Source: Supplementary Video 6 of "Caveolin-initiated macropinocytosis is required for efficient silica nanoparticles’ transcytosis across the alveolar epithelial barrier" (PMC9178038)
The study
The authors use live imaging, electron microscopy, inhibitors and RNA interference to ask how cultured human lung alveolar epithelial cells handle clumps (agglomerates) of amorphous silica nanoparticles applied to their apical (upper) side.

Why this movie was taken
To examine particle-containing compartments alongside Rab6A near the basolateral (lower) side of the cell. Living A549 cells were transiently transfected with GFP-Rab6A (green), a marker associated with the trans-Golgi network and with carrier vesicles bound for exocytosis. Fluorescent silica particles are red; yellow or orange is where the two colours coincide in the image. No inhibitor is mentioned. TIRF microscopy lights only about the lowest 250 nm above the coverslip, so objects can enter or leave the lit layer. Both panes show the same field; the right pane adds red and green lines tracing the paths of selected objects. The printed clock (min:sec) runs from 00:00 to 01:55 over 24 frames, about 5 s apart. Scale bar 2 µm.

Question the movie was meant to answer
How do the Rab6A-labelled structures and the particle compartments behave over time, and what, if any, is their spatial relationship?

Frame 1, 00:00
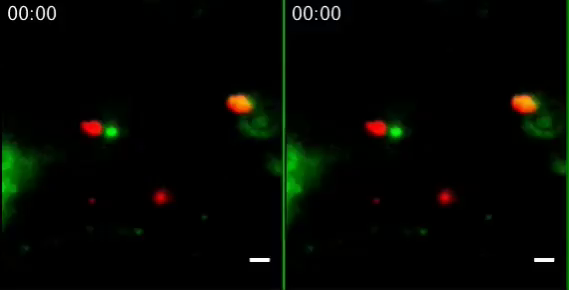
The alveolar epithelial cell has taken in silica from its apical side, and some of that silica now sits within about 250 nm of its basal membrane, the only layer TIRF lights. Particles taken up by epithelial cells usually enter endosomes and lysosomes; whether these are enclosed by membrane cannot be seen here. Rab6A is a small GTPase that, when GTP-bound, sits on trans-Golgi membranes and the carriers budding from them. In other cells it recruits kinesin and dynein adaptors, and helps carriers dock and fuse at the plasma membrane. The experiment asks whether this secretory machinery meets the silica compartments, and whether the two then travel together.

At the start the cell shows several relationships at once. One silica cluster, about 2 µm long, lies directly against a compact GFP-Rab6A body with little overlap, so they look like neighbours rather than one compartment. A second cluster coincides with Rab6A signal and adjoins a curved, ring-like Rab6A membrane; at this resolution that could mean a shared membrane or close stacking. Two smaller silica spots have no evident Rab6A. The broad Rab6A area at the edge of the field is probably Golgi-derived membrane or out-of-layer haze. One frame cannot separate attachment from chance proximity; joint movement would be better evidence.

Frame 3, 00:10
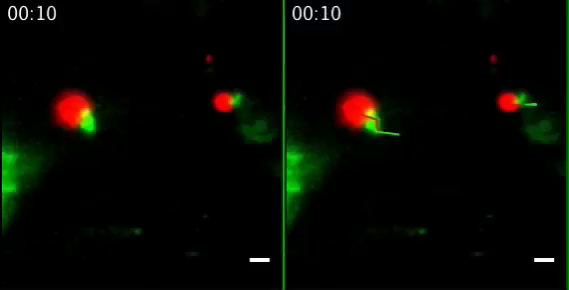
The silica compartments and their Rab6A partners now appear to travel in pairs, which makes chance proximity less likely. The first Rab6A body closes on its cluster by 00:05 and partly overlaps it; over the next 5 s the silica shifts about 2.4 µm and Rab6A about 1.4 µm the same way. Rab6A ends on a different flank, suggesting a flexible tether or sliding contact, although if the two labels were captured in turn, movement between exposures would also displace them. The nearby Rab6A ring stays put, so the whole cell is not drifting. Roughly 0.3–0.5 µm/s could be motor-driven, but no motor or track is labelled. In a companion recording with the myosin II inhibitor blebbistatin, smaller silica and Rab6A structures barely move, so actomyosin is a good candidate, acting directly or indirectly.

The second cluster moves away from the ring with a small Rab6A body trailing it, its earlier overlap resolving into side-by-side contact. This weakens my suggestion of a membrane shared with the ring.

The first cluster's signal roughly doubles in width and intensifies, probably because it descends into the brighter evanescent field; a second cluster joining, or silica spreading on release, remains possible. The larger of the two smaller silica spots is gone by 00:05 and the other barely detectable, probably because they left the lit layer, while another appears elsewhere.

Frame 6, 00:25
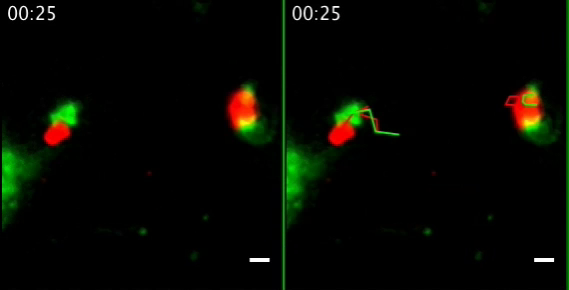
The silica compartments keep meeting Rab6A membranes, but the pairing is changeable. At the first cluster, the Rab6A body overlaps the silica at 00:15, falls to a faint haze over it at 00:20, then reappears larger beside it at 00:25. The haze suggests that it rose towards the edge of the lit layer and came back; Rab6A cycling off and onto membrane is possible but less likely within seconds. The silica shifts about 2.5 µm in the last 5 s, still within motor speeds. It also shrinks to a compact cluster, favouring vertical movement over my earlier alternative of silica spreading on release.

The second cluster overlaps its small Rab6A body. A new silica cluster then appears within the ring's outline at 00:20, probably from above. By 00:25 one elongated silica mass spans the gap, with Rab6A at both ends and a brighter ring edge. This revives the possibility of docking with the ring, although TIRF cannot distinguish compartment fusion from close packing.

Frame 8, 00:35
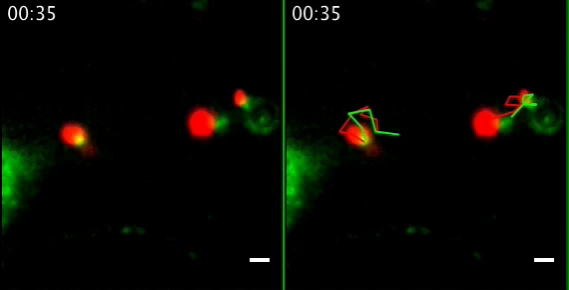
The silica by the Rab6A ring separates into two compartments, so the elongated mass at 00:25 was more likely close packing than fusion. By 00:30 it has resolved into two spots, of which only the one beside the ring clearly overlaps Rab6A. By 00:35 the departing cluster lies about 4 µm from the earlier mass, now with a small Rab6A body trailing on the side facing the ring; that body may have come from the ring's edge, which carried a bright patch at 00:30. The cluster's last step is about 0.5 µm/s. The smaller cluster stays beside the ring, touching a Rab6A projection that may be a tubule or an adjacent carrier.

At the first cluster, Rab6A overlaps the silica at 00:30, then shrinks to a small patch on its other side, while the pair doubles back and then turns. A dim silica spot lies beside the bright one in both frames, so the cluster may be composite. The reversal shows only that the driving force changes direction; it does not identify the motor.

The departing cluster's marked enlargement and brightening probably reflect descent toward the basal membrane. No silica burst or dispersal indicates release.

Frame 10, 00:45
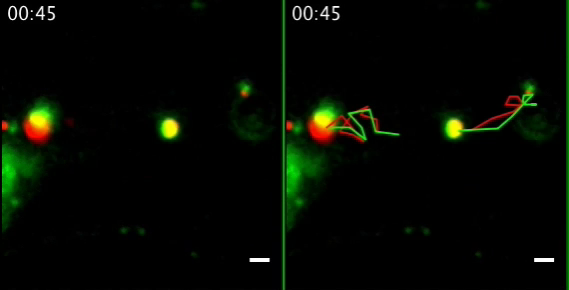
Both mobile silica compartments keep their Rab6A partners, strengthening the case for physical coupling, and contact tightens in the second pair. The cluster leaving the ring travels about 1 µm, then about 2 µm in successive 5 s steps. Its Rab6A body moves faster in the second step, roughly 0.7 µm/s, and catches up until the two signals almost coincide. Rab6A membrane may now wrap the silica or have fused with its compartment, but stacking within the lit layer would look the same.

The first cluster reverses again, at up to about 0.6 µm/s, and ends closer to the broad Rab6A area. Its Rab6A does not tighten: a large body lies along one side at 00:40 and the opposite side at 00:45, about 1 µm off centre each time, which suggests a flexible or sliding contact. Another small silica–Rab6A pair enters beyond it by 00:45.

The departing silica shrinks again without visible scatter, so the descent I proposed was probably brief; partial release is not excluded. At the dimming ring, the remaining silica dwindles to a speck beside a Rab6A bud-like spot, probably as both rise.

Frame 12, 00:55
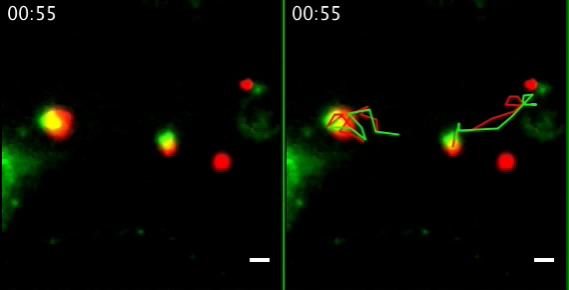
The departing silica compartment and its Rab6A body separate and rejoin, as two tethered or repeatedly docking organelles would. Nearly coincident at 00:45, they lie about 1.6 µm apart between centres by 00:50, still touching. The Rab6A body then follows the silica at roughly 0.4 µm/s, and they overlap again by 00:55. My suggestion that Rab6A membrane had wrapped or fused with this compartment is weakened, and stacking fits better, provided both labels were captured at the same moment; if Rab6A was recorded before silica, a moving compartment would also show Rab6A lagging.

At the first cluster, Rab6A lies wholly within the silica outline at 00:50, then shifts to the side facing the broad Rab6A area, as the silica moves back away from that area at about 0.2 µm/s. Sliding or rolling contact could explain this, and so could the same lag.

Beside the ring, silica brightens again and passes to the other side of its Rab6A spot, supporting vertical movement. A new silica compartment appears by 00:55, probably from above, without detectable Rab6A, so pairing is not universal within the lit layer.

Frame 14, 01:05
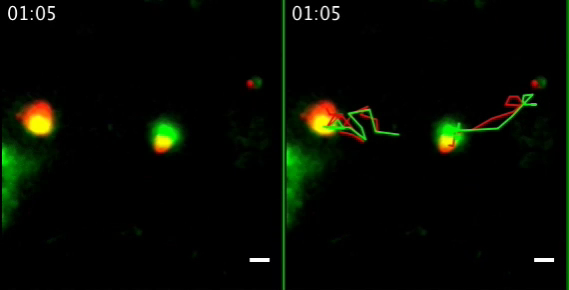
Both pairs jostle locally, moving about 1 µm or less per step, and the Rab6A body keeps changing its position around the silica without losing contact, as a rolling or flexibly tethered pair might. In the first pair, the silica moves about 1 µm per step back toward the side of the broad Rab6A area. Rab6A is left on its trailing side at 01:00, then catches up at roughly 0.4 µm/s and overlaps its lower part.

The second pair stays within about 1 µm of where it was, so its long runs have paused. Its Rab6A body enlarges and brightens as the silica shrinks at 01:00, but by 01:05 both have grown. The first change suggests that the pair tumbled, bringing Rab6A nearer the basal membrane; the second suggests descent of the pair together, although added Rab6A membrane is possible.

The unpaired silica compartment shifts about 1 µm and is gone by 01:05. It probably rose out of the lit layer; no scatter is visible, but release between frames cannot be excluded. The Rab6A ring also fades, while the small pair beside it overlaps, then separates again.

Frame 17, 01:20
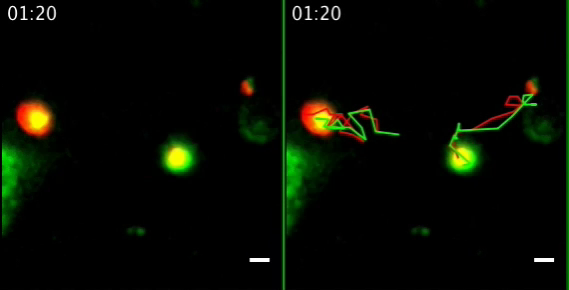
The silica compartment and its Rab6A body swap sides without parting, which suggests two organelles held by a flexible or rolling contact. In the second pair, silica moves about 1.7 µm by 01:10, with Rab6A trailing. The Rab6A body then crosses to the opposite side by 01:15, at roughly 0.6 µm/s, while the silica shifts under 1 µm. Rab6A may swing on a tether or be moved independently. Yet at 01:15 Rab6A lies less than 1.5 µm from where the silica was at 01:10, so following the silica's path, or being recorded slightly before it, could give the same picture.

By 01:20 Rab6A enlarges, brightens and surrounds the silica in projection. It was small while the silica was brightest, which fits vertical tumbling with Rab6A now nearer the basal membrane. Wrapping, fusion or added Rab6A membrane would look similar, but earlier overlaps came apart.

In the first pair, Rab6A moves from below the silica to its flank, then lies within its outline. The small pair also rotates. A small silica spot with faint Rab6A beside it appears at 01:10 about 2 µm from where the unpaired compartment was lost, perhaps that compartment returning. The Rab6A ring reappears, so its fading was probably vertical movement rather than disassembly.

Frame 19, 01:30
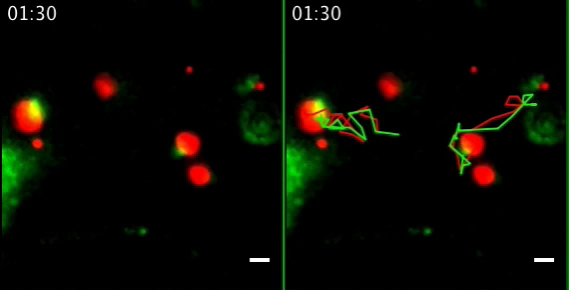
Silica compartments now gather near the basal membrane, most with little or no Rab6A. By 01:30 two large clusters and several smaller ones are visible that were absent or faint, probably because they descended from above. A small focus or illumination shift could contribute, since many appear together.

In the second pair, silica expands over the Rab6A body at 01:25, then Rab6A shrinks to a small patch on one side of a cluster. This reversal supports the tumbling I proposed and weakens wrapping or fusion at 01:20. A second, similarly bright cluster now sits about 3 µm away, with at most a trace of Rab6A. The two are roughly equidistant from the earlier position, so the compartment may have divided, but arrival of a separate one is equally plausible.

At the first pair, Rab6A shifts again around the silica's flank. Beside the ring, silica and Rab6A exchange sides while staying close. No diffuse silica indicates release.

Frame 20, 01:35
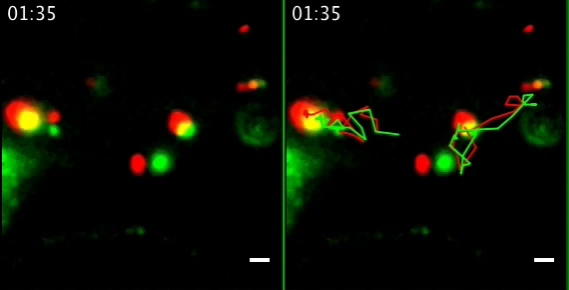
Some silica compartments that seemed to lack Rab6A at 01:30 now have Rab6A neighbours, so part of my impression of unpaired silica probably reflected partners lying above the lit layer. The large upper cluster shrinks to a dim spot beside faint Rab6A, as expected if it rose. A separate bright Rab6A body about 2 µm wide appears beside a compact silica compartment, their edges almost touching. If that silica is the neighbouring cluster from 01:30, it moved about 6 µm, or 1.2 µm/s. The Rab6A body lies within about 0.6 µm of that straight path, as a trailing partner would, although arrival of a new pair is equally plausible. Small Rab6A vesicles travel at about 1.2–1.7 µm/s in HeLa cells [PMC7710357], but most silica steps here are far slower.

In the second pair, the silica shifts about 2 µm, and Rab6A brightens and moves to its opposite side, which fits rolling, tumbling or trailing. At the first pair, Rab6A overlaps the silica more fully, and a smaller silica–Rab6A pair lies alongside. Beside the ring, silica elongates and partly overlaps Rab6A, probably as compartments cluster. One small spot still lacks visible Rab6A.

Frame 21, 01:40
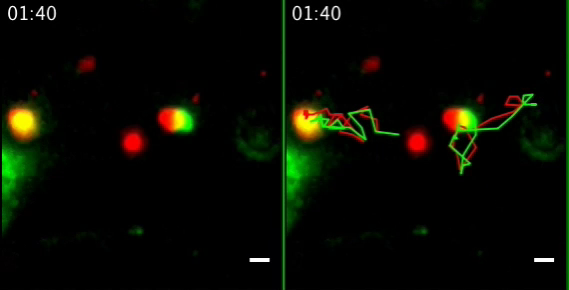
Rab6A stays with the two tracked silica compartments, while other silica loses detectable Rab6A from the lit layer. The compact silica compartment beside the large Rab6A body moves about 2.3 µm in 5 s, roughly 0.5 µm/s, while that Rab6A body disappears. It may have risen out of the lit layer or, at about 1 µm/s, joined the second pair, whose Rab6A signal enlarges. Their near contact at 01:35 therefore may have been a passing encounter. The upper silica cluster, dim at 01:35 with faint Rab6A beside it, probably reappears about 2 µm on as an elongated compartment with at most a trace of Rab6A.

In the second pair, Rab6A swings to the silica's flank while still overlapping it, again fitting a flexible contact. At the first pair, silica shrinks and Rab6A now covers nearly all of it. Stacking remains likely, since earlier overlaps separated, but wrapping is possible. The smaller adjoining pair and the pair beside the ring are gone, leaving at most faint silica specks nearby. They probably rose or, in the first case, merged into the larger signal; no scatter suggests release.

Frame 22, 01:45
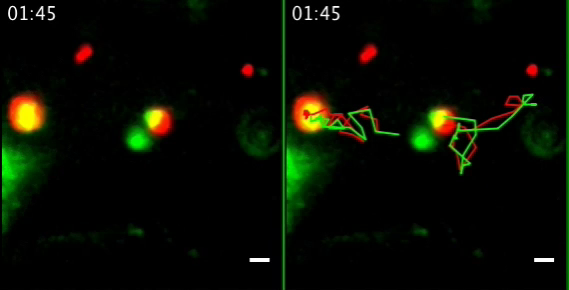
The silica compartments and Rab6A bodies again appear to trade places rather than combine. In the second pair, Rab6A swings to the opposite side of the silica, covering about 2.8 µm (near 0.6 µm/s) while the silica moves only about 1 µm, again fitting a flexible or rolling contact.

The compact silica compartment vanishes, and a Rab6A body without visible silica appears within about 0.5 µm of its last position. They may be a coupled pair that tumbled, putting Rab6A nearer the basal membrane; if so, I was too quick to call their 01:35 contact a passing encounter. The silica could instead have joined the second pair, about 3.4 µm away, or been released, though no scatter is visible.

At the first pair, silica now extends beyond Rab6A, weakening the wrapping possibility. Near the ring, silica brightens beside a faint Rab6A spot, so its earlier dimming was probably a rise. The elongated silica compartment still lacks evident Rab6A.

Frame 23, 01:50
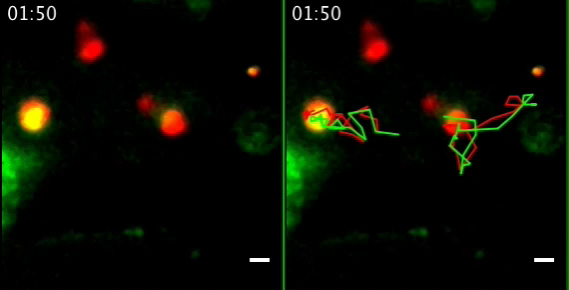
The silica compartments keep turning over within the lit layer while their Rab6A partners fade or swing behind them, as expected for loosely coupled organelles that tumble. In the second pair, the silica moves about 1.3 µm and stays bright, while its Rab6A body dims sharply to a weak signal over one side. Rab6A has probably rotated above the silica; GTPase leaving the membrane within 5 s is less likely.

The separate Rab6A body disappears, and a faint silica spot appears about 3.6 µm away. A tumbling pair moving at roughly 0.7 µm/s could explain both, but independent vertical movements are as plausible, so my 01:45 suggestion of coupling remains unproven.

The first pair drifts about 0.7 µm together, still heavily overlapped. Near the ring, silica and Rab6A now nearly coincide. The elongated silica compartment broadens and gains a dim extension, probably a second cluster lying higher, still without evident Rab6A. That extension is localised rather than dispersing, so it does not establish release.

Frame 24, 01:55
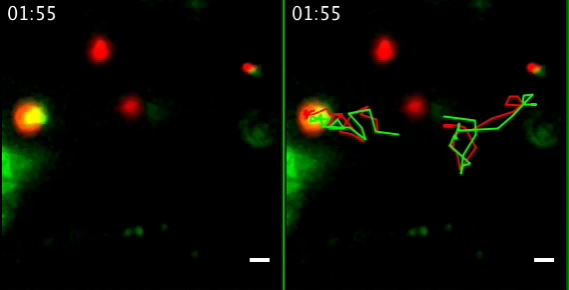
The silica compartments and Rab6A bodies separate again where they had seemed merged, so the movie ends leaning towards flexible contact between distinct organelles rather than a shared membrane. In the first pair, the silica shifts about 0.6 µm and Rab6A, nearly centred on it at 01:50, now protrudes from the flank facing the second pair. Near the ring, silica and Rab6A resolve into adjoining signals after almost coinciding; this pair moves so little that a real side-by-side arrangement is the easiest reading.

The second pair is harder to follow. Its bright silica is gone, while a dimmer silica compartment lies about 4.7 µm away and faint Rab6A lies between the two, about 2 µm from the silica's last position. One run at about 0.9 µm/s is possible, but the pair more likely rose while the neighbouring faint silica moved about 1.6 µm and descended.

The elongated silica loses its extension without scatter, consistent with part of it rising. Release is not demonstrated, and whether Rab6A moves or docks these compartments would need functional tests.

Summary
Near the basal membrane of this alveolar epithelial cell, silica compartments and GFP-Rab6A bodies travel in loosely coupled pairs, most simply read as neighbouring organelles. At 00:00 one silica cluster abuts a Rab6A body, and another overlaps Rab6A signal beside a Rab6A ring. The first pair moves together from 00:05, reverses several times, and ends almost 7 µm from its start. The second silica cluster leaves the ring by 00:35, with a Rab6A body trailing, pauses around 01:00–01:05, then moves on and partly back by 01:40. Silica steps mostly cover 0.3–3 µm in 5 s, with pauses and turns. In a companion recording with the myosin II inhibitor blebbistatin, smaller silica and Rab6A structures typically step under 0.2 µm, so actomyosin probably contributes, directly or indirectly; microtubule motors, which Rab6 also binds [PMC5665954], are not tested here. Within each pair, Rab6A trails, overlaps or crosses to the other side of the silica (01:10–01:20, 01:40–01:45), suggesting a flexible or rolling contact. More silica enters the lit layer from 01:30, some without detectable Rab6A. By 01:55 the first pair persists, while the second has faded or separated. Appearances and losses probably reflect vertical movement; no silica release is evident.

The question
The movie answers this partly. It clearly shows sustained proximity and joint movement in two tracked pairs: neighbours at 00:00, co-travel at 00:10–00:35 and 00:45–00:55, and roughly parallel paths at 01:20 and 01:40. Near-complete overlap at 00:45, 01:20 and 01:40 is later followed by separation or offset, so close contact between distinct organelles fits better than lasting fusion. Two limits apply. TIRF cannot exclude brief membrane sharing, and Rab6A in the mobile pairs tends to lie where the silica has just been. A trailing partner would do that, but so would a single moving compartment whose labels were captured one after the other. The slow pair near the ring is less affected and still separates into adjoining signals. Pairing is not universal: silica lacks evident Rab6A at 00:55 and 01:40–01:55. These are a few selected objects in one cell. The movie does not show whether Rab6A drives movement, docking or exocytosis.

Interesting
First, Rab6A bodies change sides around the silica while the pair stays together (01:10–01:20, 01:40–01:45). This could mean a flexible tether, independent motors, or a time lag between labels; I am fairly confident of the displayed swaps, less so of their cause. Faster, simultaneous two-channel volumetric imaging, with acute inhibition of myosin II and of microtubule motors, could separate these.

Second, the Rab6A ring, about 3 µm across, stays largely in place while one silica cluster departs and a smaller silica–Rab6A pair lingers nearby. It might be a docking or sorting station, possibly a large endosome or lamellar body; this is speculative. Correlative electron microscopy with LAMP1, ABCA3 and Golgi markers could identify it.

Third, an elongated silica compartment remains with at most a trace of Rab6A through 01:40–01:55, although it is probably the cluster that had a faint Rab6A neighbour at 01:35. Rab6A may be unnecessary for staying in this layer, or its partner may have risen above it. I am moderately sure that Rab6A is nearly absent from the layer, unsure about the cell. Simultaneous TIRF and confocal imaging, with Rab6A depletion and rescue, would test this.

